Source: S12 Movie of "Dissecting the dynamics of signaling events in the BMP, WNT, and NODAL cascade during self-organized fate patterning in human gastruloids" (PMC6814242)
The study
The authors grow human embryonic stem cells as flat colonies on circular micropatterns, treat them with BMP4 so that they form patterns of different cell fates, and measure BMP, WNT and NODAL signaling in space and time.

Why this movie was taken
It is the control, without inhibitor, for movies in which the BMP inhibitor LDN193189 was added at different times. The ESI017 cells carry GFP inserted at the endogenous β-catenin locus and received 50 ng/ml BMP4. Grey level is GFP-β-catenin. Because β-catenin also sits at cell-cell junctions, membrane pixels were masked out (black lines and spots within the colony); the remaining nonmembrane signal is used as the readout of WNT signaling. One colony, 700 µm in diameter, is shown on a black background. Spinning disk confocal, 5 z-slices per position, every 30 min; the caption gives 2–46 h after BMP4 (the methods say 3–47 h). No clock or scale bar is visible in the two frames seen.

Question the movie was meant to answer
How does nonmembrane β-catenin level change over time, and across the colony from edge to center, after BMP4 treatment without inhibitor?

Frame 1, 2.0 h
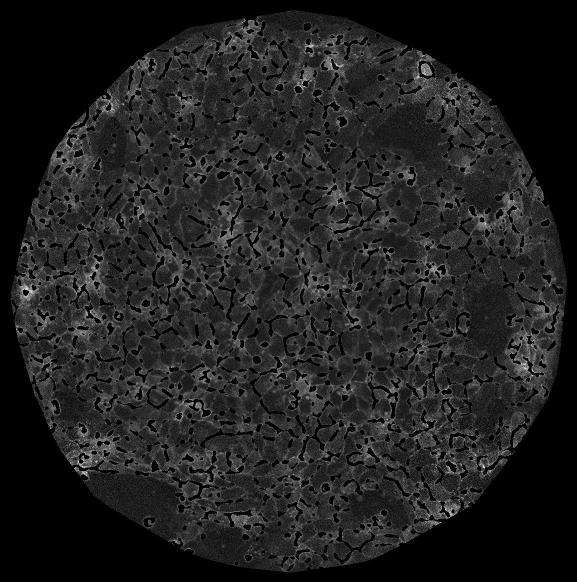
The colony is a confined epithelial sheet of human pluripotent stem cells in which β-catenin does two jobs. Most of it holds E-cadherin junctions together; a small free pool is normally phosphorylated by the APC/Axin/GSK3 destruction complex and degraded. When WNT ligand binds Frizzled and LRP5/6, that complex is inhibited, and free β-catenin accumulates and enters nuclei to drive TCF target genes such as those of the primitive streak. In this system BMP4 is known to induce WNT ligands, which in turn induce NODAL, so nonmembrane GFP-β-catenin should report the second tier of the cascade, with a delay for transcription, secretion and protein build-up. This uninhibited control tests when and where along the radius that rise occurs.

At 2 h the cells appear near a WNT-low baseline: average nonmembrane β-catenin is the same from edge to center, cell interiors are only a little brighter than bare substrate, and no ring of raised β-catenin has formed. Brighter patches cluster around masked junctions, so they probably include crowded cells and junctional β-catenin that escaped the mask rather than WNT response alone. Several smooth, dark areas without cell outlines, mostly near the margin, are bare gaps. One time point cannot tell whether the cells never filled them or have begun to pull away.

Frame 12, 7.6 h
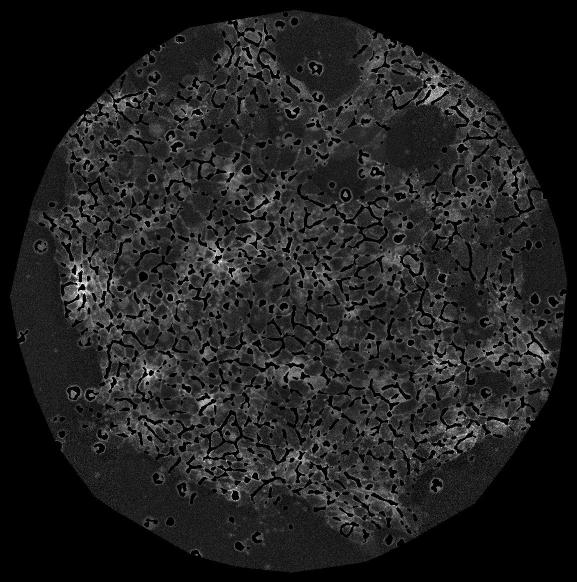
The colony is behaving as a contractile epithelium: neighbours stay joined while the sheet loses its hold on the margin. An edge lifts at the lower left by 3 h, the bare zone then extends along the lower border, and between 5.5 and 7.6 h the left flank also pulls inward, with further openings at the top and lower right. Tissue cover falls steadily, by only a few percent of the pattern over these hours. Isolated rounded cells or fragments remain on the exposed surface. Actomyosin tension transmitted through cadherin-catenin junctions probably outpulls the matrix adhesions. A sister colony whose BMP receptors were blocked with LDN193189 from 0 h begins to lose its margin over the same hours, so BMP signaling is not needed. Washout of the ROCK inhibitor used for seeding is a doubtful trigger: one protocol removes it 2 h after seeding, the day before ligand is added [PMC6234031].

Nonmembrane β-catenin is somewhat brighter in patches, notably along the retracted left edge and at interior foci, but interiors elsewhere stay dim and no continuous ring has formed. Because these patches coincide with compacted cells and dense junctions, crowding explains them at least as well as WNT.

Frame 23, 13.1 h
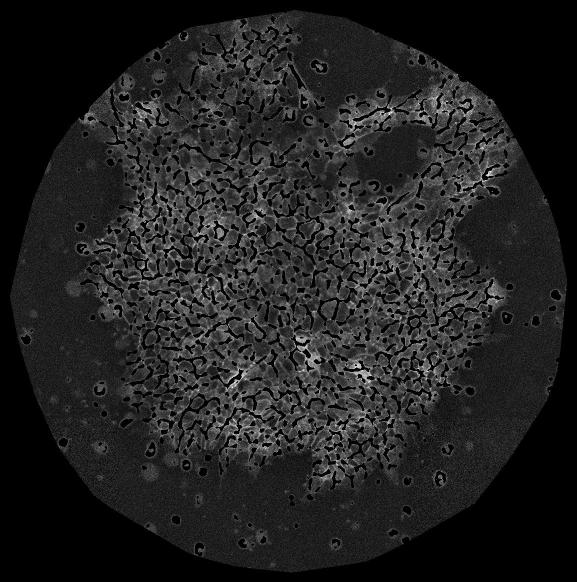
The epithelium is still contracting as one connected tissue, packing more cells into less area: tissue cover falls to about 70% of the pattern. The right flank detaches around 10 h and is drawn inward through 13 h, and a bay deepens on the upper left. The new borders are concave arcs between points that still hold, as expected if cortical tension pulls against a few remaining adhesions. In the upper right, a stretched tissue bridge with elongated junctions arches over a persistent hole, while a dim area inside the right flank becomes filled with cells, so contraction widens outer gaps but closes some inner ones.

Between about 9 and 11 h, nonmembrane β-catenin is raised in a broken rim some 20–60 µm behind the retracting border, including the left-edge patch. This rim follows the torn border rather than the pattern margin and evens out by 13 h, when the signal is modestly higher across the packed interior with no ring. Compaction can explain this rise: the LDN-treated sister colony contracts in the same way and brightens to a similar degree without BMP signaling. The tissue edge, where BMP response is reported to be concentrated by about 12 h [PMC6398983], no longer matches the pattern margin, complicating radial averages.

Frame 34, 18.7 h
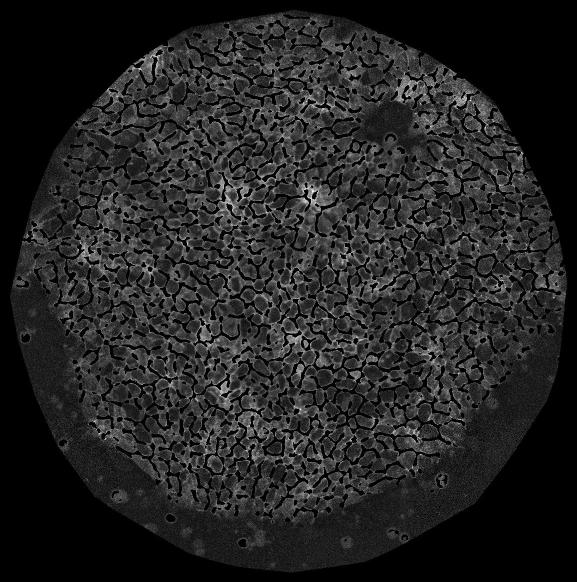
The epithelium switches from retraction to spreading and recovers most of its pattern, tissue cover rising from a low of about 68% near 14 h to about 90%. The upper clefts and left bay fill progressively, the right flank advances mainly after 16 h, and the lower border moves outward and smooths, leaving a bare crescent below. Covering roughly 100 µm of the right bay within a few hours is too fast for division alone. Many cells show broader outlines, so they probably flatten and crawl outward as contractility falls and matrix adhesions re-form, with proliferation contributing. BMP signaling is not required, because the LDN-treated sister colony also re-spreads, but that colony turns round only near 21 h and is not confluent until about 35 h. BMP could therefore hasten recovery; one colony of each kind cannot show it.

The upper-right hole first widens, its rim pulled into a smooth arc by about 16 h, then shrinks rapidly as neighbouring cells move in. Local tension thus seems to yield later than at the outer edge.

Nonmembrane β-catenin does not climb as the sheet spreads: many interiors look dimmer, no ring forms, and bright foci are scattered and shifting. This favours crowding over early WNT stabilization for the rise noted at 13 h.

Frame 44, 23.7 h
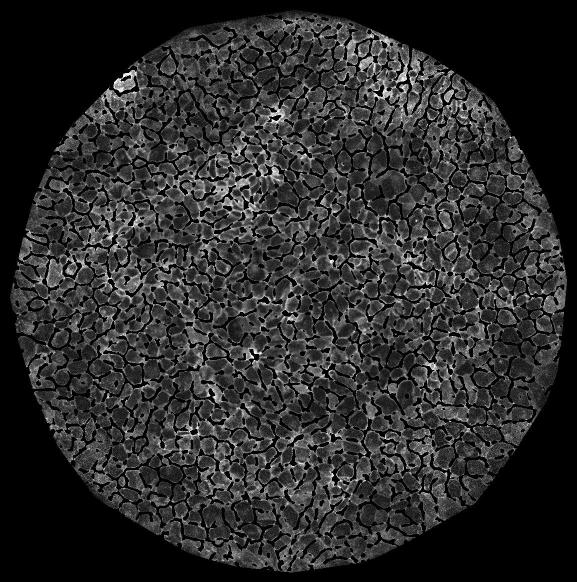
The epithelium completes its recovery and is again confluent to the pattern margin. The upper-right hole, roughly 65 µm wide, seals within about an hour. The lower crescent closes mostly between 19.7 and 22.2 h, its last remnant at the lower right, an advance of roughly 70 µm that again implies crawling and flattening more than division. Many cells now have broad, rounded-polygonal outlines, especially near the margin and beside the former hole, where several large cells have dim interiors, as expected if the sheet thins and relaxes. With the edge restored, radial position becomes meaningful again.

Nonmembrane β-catenin rises modestly across the whole covered colony, by about a third above the level of bare substrate, and also becomes more uneven. This rise is not radial: edge, mid-radius and center end at nearly the same level. Cells packed as closely in the LDN-treated sister colony are about as bright over these hours, so no BMP-dependent WNT response needs to be invoked yet. Patches at the upper-left and upper-right margins persist for hours, unlike the shifting interior foci, and still contain compact or elongated cells with dense junctions. They could mark local early stabilization, but there is no ring, so a coordinated WNT response remains unproven at this stage.

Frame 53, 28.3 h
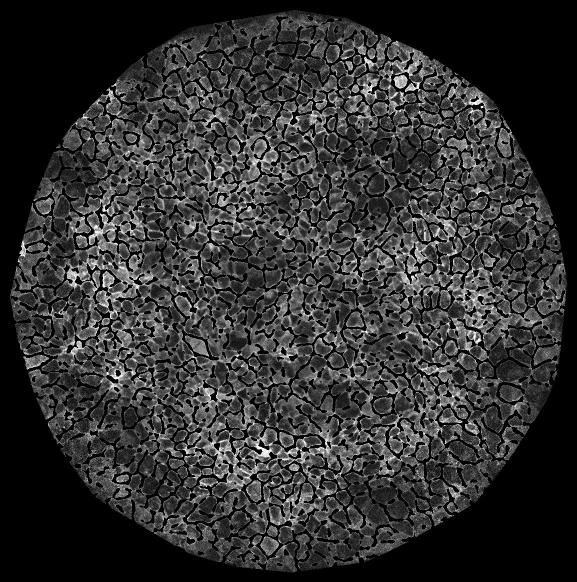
Nonmembrane β-catenin now begins to organize by radial position, the first pattern here that resembles a coordinated WNT response. The left flank brightens from about 25 h and stays raised through 28 h, a lower arc strengthens by about 26 h, and the right flank follows. Together they form a broken belt roughly 80–180 µm inside the edge, around a dimmer center. Outside it, much of the margin holds broad, dim cells, particularly at the lower left and lower right, while the upper-right margin stays bright and the former hole region remains low.

Cell interiors brighten in the belt, not just junction borders. Packing alone does not account for it: at the same junction spacing, cells of the LDN-treated sister colony are clearly dimmer. Destruction-complex inhibition by BMP4-induced WNT is therefore probable. Edge cells may be diverging toward another fate with less stabilized β-catenin, but these frames show no fate marker.

The tissue itself starts to creep toward the center, at about 1–3 µm/h. An inward shift of the belt is not yet resolved.

The upper-left marginal patch dims after about 25 h while the belt strengthens, making a local cause likelier for it.

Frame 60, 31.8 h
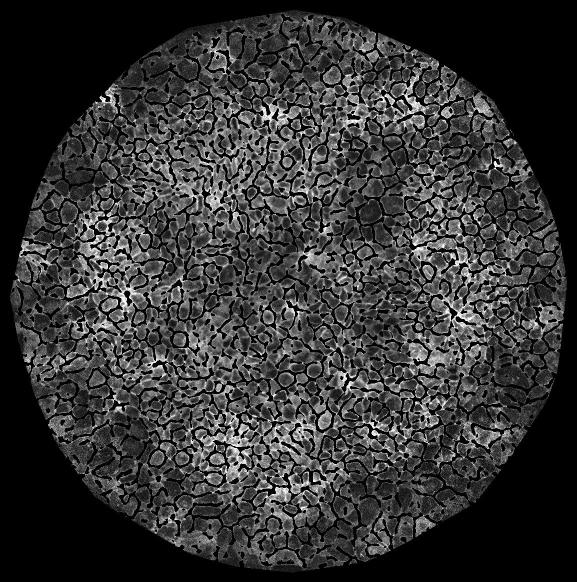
The belt of raised nonmembrane β-catenin consolidates, strengthening the case that WNT is stabilizing β-catenin by radial position. The left flank intensifies most clearly by 30.3 h and stays high through 31.3 h, the lower arc strengthens from about 30.3 h, and the right flank and upper-left interior follow. Individual foci shift, but these sectors persist over several frames, unlike the earlier flicker. The belt remains incomplete through the former hole region, whose broad cells stay dim, as do many marginal cells. That gap suggests that local history or cell thickness modifies the pattern. Equally packed cells in the LDN-treated sister colony remain much dimmer than the belt, so closer packing can only be a minor part of the rise.

The belt's outer border stays about 85 µm from the edge, while the center begins to brighten more slowly behind it. An inward WNT wave has been reported in this system; over these hours I see mainly strengthening in place. The cells, however, creep inward at roughly 2 µm/h, and the dim cells of the former hole move toward the center with them.

By 31.8 h, cells in several places converge on bright points, including an interior focus visible since 31.3 h. These rosette-like arrangements could reflect apical constriction or extrusion; ingression is not demonstrated. Isolated bright, smooth-outlined cells, such as one at 30.3 h on the right, last about an hour and are probably mitotic.

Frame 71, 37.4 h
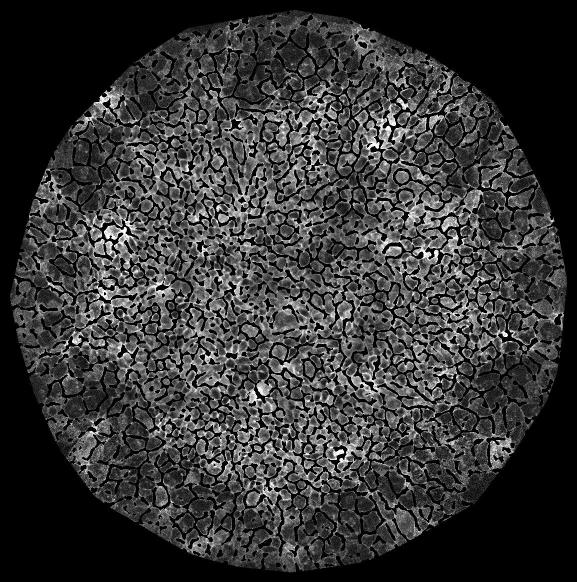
Raised nonmembrane β-catenin now extends from the belt into the interior, turning a ring-like pattern into a broad inner domain surrounded by a dim margin. The left flank peaks near 32.9 h and stays high while the center catches up, mostly after about 34 h; by 37.4 h the average center is within about a tenth of the belt. This fits the inward WNT activity reported in this system, with ligand production or response recruiting inner cells; in similar colonies SMAD2/3 activity also spreads inward between 24 and 36 h [PMC6398983]. I cannot trace a discrete moving front. Inner cells are small and closely packed, but equally packed cells in the LDN-treated sister colony stay far dimmer.

The tissue converges toward the center at about 3 µm/h, probably compacting the inner domain while marginal cells stay broad. Over these hours that carries cells only about 20 µm, too little to bring belt cells to the center, so central cells must raise their own β-catenin. The dim cells of the former hole do not simply brighten where they were: they shift inward and stretch into a dim strip running from near the center toward the upper right, still clear at 37.4 h.

Outside, broad marginal cells stay dim in most sectors, consistent with a separate edge fate, though no fate marker is shown. Bright rosette-like foci, including the central one, mostly come and go, offering no evidence of sustained ingression.

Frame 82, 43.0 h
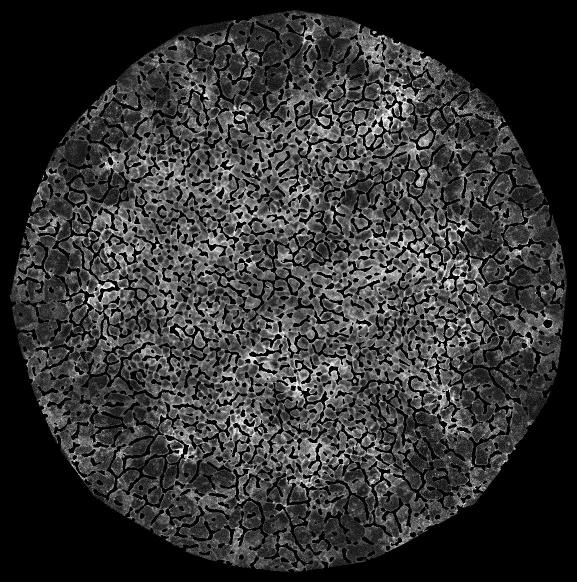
The colony mainly holds its two-zone pattern, so the WNT-associated rise in β-catenin looks close to a plateau. Nonmembrane β-catenin stays high across the inner domain and low in most broad marginal cells, and the last average difference between belt and center disappears as the belt dims slightly. The boundary between the zones moves inward by roughly 10 µm and is uneven, with brighter sectors reaching the edge at the upper right. Cells still creep inward at about 2–3 µm/h, which is enough to explain that shift, so the boundary is probably carried with the tissue rather than by cells switching WNT off. Marginal cells sit near the level of the LDN-treated sister colony. Stable marginal differences suggest lasting cell-state divergence, probably an edge fate insulated from or less responsive to WNT; outer cells of such colonies have been described as amnion-like [PMC9106331].

The dim strip between the center and upper right remains clear to 40.9 h and only partly blends in by 43 h. One large interior cell persists to 40.9 h, then is no longer recognizable; division, contraction or overlap are all possible.

Inner cells remain tightly packed, and their masked junctions often appear as short fragments rather than closed outlines. Junction remodeling, as in epithelial-mesenchymal transition, could contribute, but crowding and masking could too.

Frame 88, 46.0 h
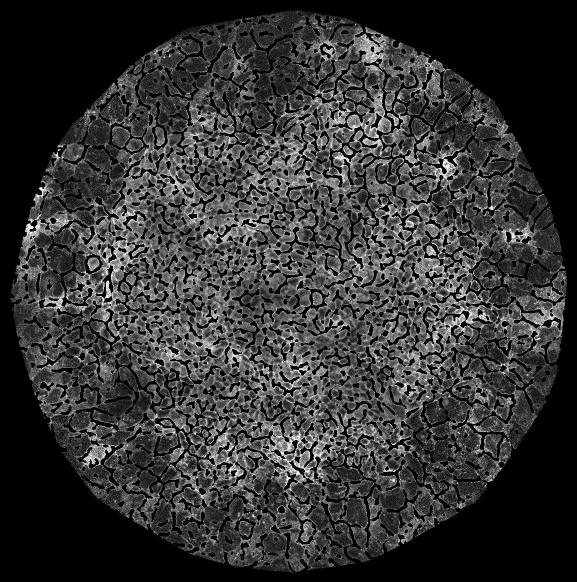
The colony holds its two-zone state to the end of the movie, so the WNT-associated rise in β-catenin appears to have reached a plateau. Small, packed inner cells keep raised nonmembrane β-catenin, broad marginal cells mostly stay dim, and their boundary shows no clear further shift over these three hours, although the cells still creep inward. Across the whole movie, a low baseline gives way to a broken belt from about 25–28 h, then to a filled inner domain by about 37 h, consistent with delayed, BMP4-induced WNT. Packing adds little: the LDN-treated sister colony becomes as densely packed but stays near the level of the margin here.

The margin is not uniform: bright patches emerge on the left edge from about 44 h and one persists on the right. They surround dense junctions, so local tension or junctional spillover is as likely as WNT. At the upper-right boundary, one cell brightens, rounds up by 44.5 h, and is no longer recognizable as a single round cell by 45 h; mitosis is probable, extrusion possible.

The dim strip from the center toward the upper right remains faintly visible to the end.

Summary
A confined sheet of human pluripotent cells uses β-catenin both to hold its cadherin junctions and, when WNT blocks the destruction complex, to activate target genes. In this system BMP4 is known to induce WNT ligands, so stabilized β-catenin should rise after a delay.

At 2 h cell interiors were dim throughout. The sheet then pulled off its margin, remaining connected but covering only about 68% of the pattern near 14 h. Nonmembrane β-catenin rose modestly with packing, dipped between about 16 and 19 h as the sheet re-spread, then rose again at all radii as it became confluent by about 22 h. A sister colony with BMP receptors blocked from 0 h shows similar levels at equal packing, so none of this requires WNT. From about 25–28 h, cells in a broken belt inside the edge gained β-catenin beyond that level, and the belt strengthened to about 33 h. The dimmer center caught up mostly after 34 h, and by 37 h a broad inner domain of small, packed cells lay inside a margin of broad, mostly dim cells. This two-zone state largely held to 46 h while cells crept inward, consistent with delayed WNT signaling and a probably distinct edge fate.

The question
The movie answers it largely, for one colony. Nonmembrane β-catenin starts low at all radii (2 h), rises first in an incomplete belt roughly 80–180 µm inside the edge (28.3 h), then fills the center (37.4 h) and approaches a plateau, while most of the margin stays lower (46.0 h), near the level of the BMP-blocked colony. The order, belt before center, fits the inward WNT activity reported in this system, but I could not trace a discrete front. Cells themselves move inward at about 2–3 µm/h from about 28 h. That can explain a small late inward shift of the outer boundary, but not the filling of the center. Timing before about 24 h is uncertain because retraction changed cell density and displaced the edge. Packing explains little of the later rise, since equally packed BMP-blocked cells stay much dimmer; cell height and junctional spillover remain unmeasured. An uninhibited sister colony from another experiment shows the same belt but fills its center later, so timing varies.

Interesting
First, the sheet retracts and then recovers within a day. It may be passing from high actomyosin tension to renewed adhesion and spreading. The event is certain and BMP signaling is not needed, because the BMP-blocked colony also retracts and recovers, though only by about 35 h. Another uninhibited colony hardly retracts, so it is not an obligatory step. The cause is unknown. Compare replicate colonies with and without BMP4, using ROCK inhibition and traction-force measurements.

Second, the torn upper-right region leaves a lasting trace. Its broad, dim cells are carried toward the center and stretched into a strip still dim at 43 h, nearly a day after the hole closed by about 20 h. Mechanical history may lower WNT response, or the cells may simply be thin. I am confident of the displacement and unsure of the reason. Make holes by laser ablation, and image a WNT transcriptional reporter with a volume marker.

Third, broad marginal cells and small inner cells separate along an uneven boundary while the tissue converges inward. This convergence is much weaker in the BMP-blocked colony, so it may belong to the patterning response, with edge cells spreading as inner cells compact and remodel junctions. The size difference and drift are clear; the fates are guesses. Stain for CDX2, ISL1, BRA and E-cadherin after imaging, with cell tracking.

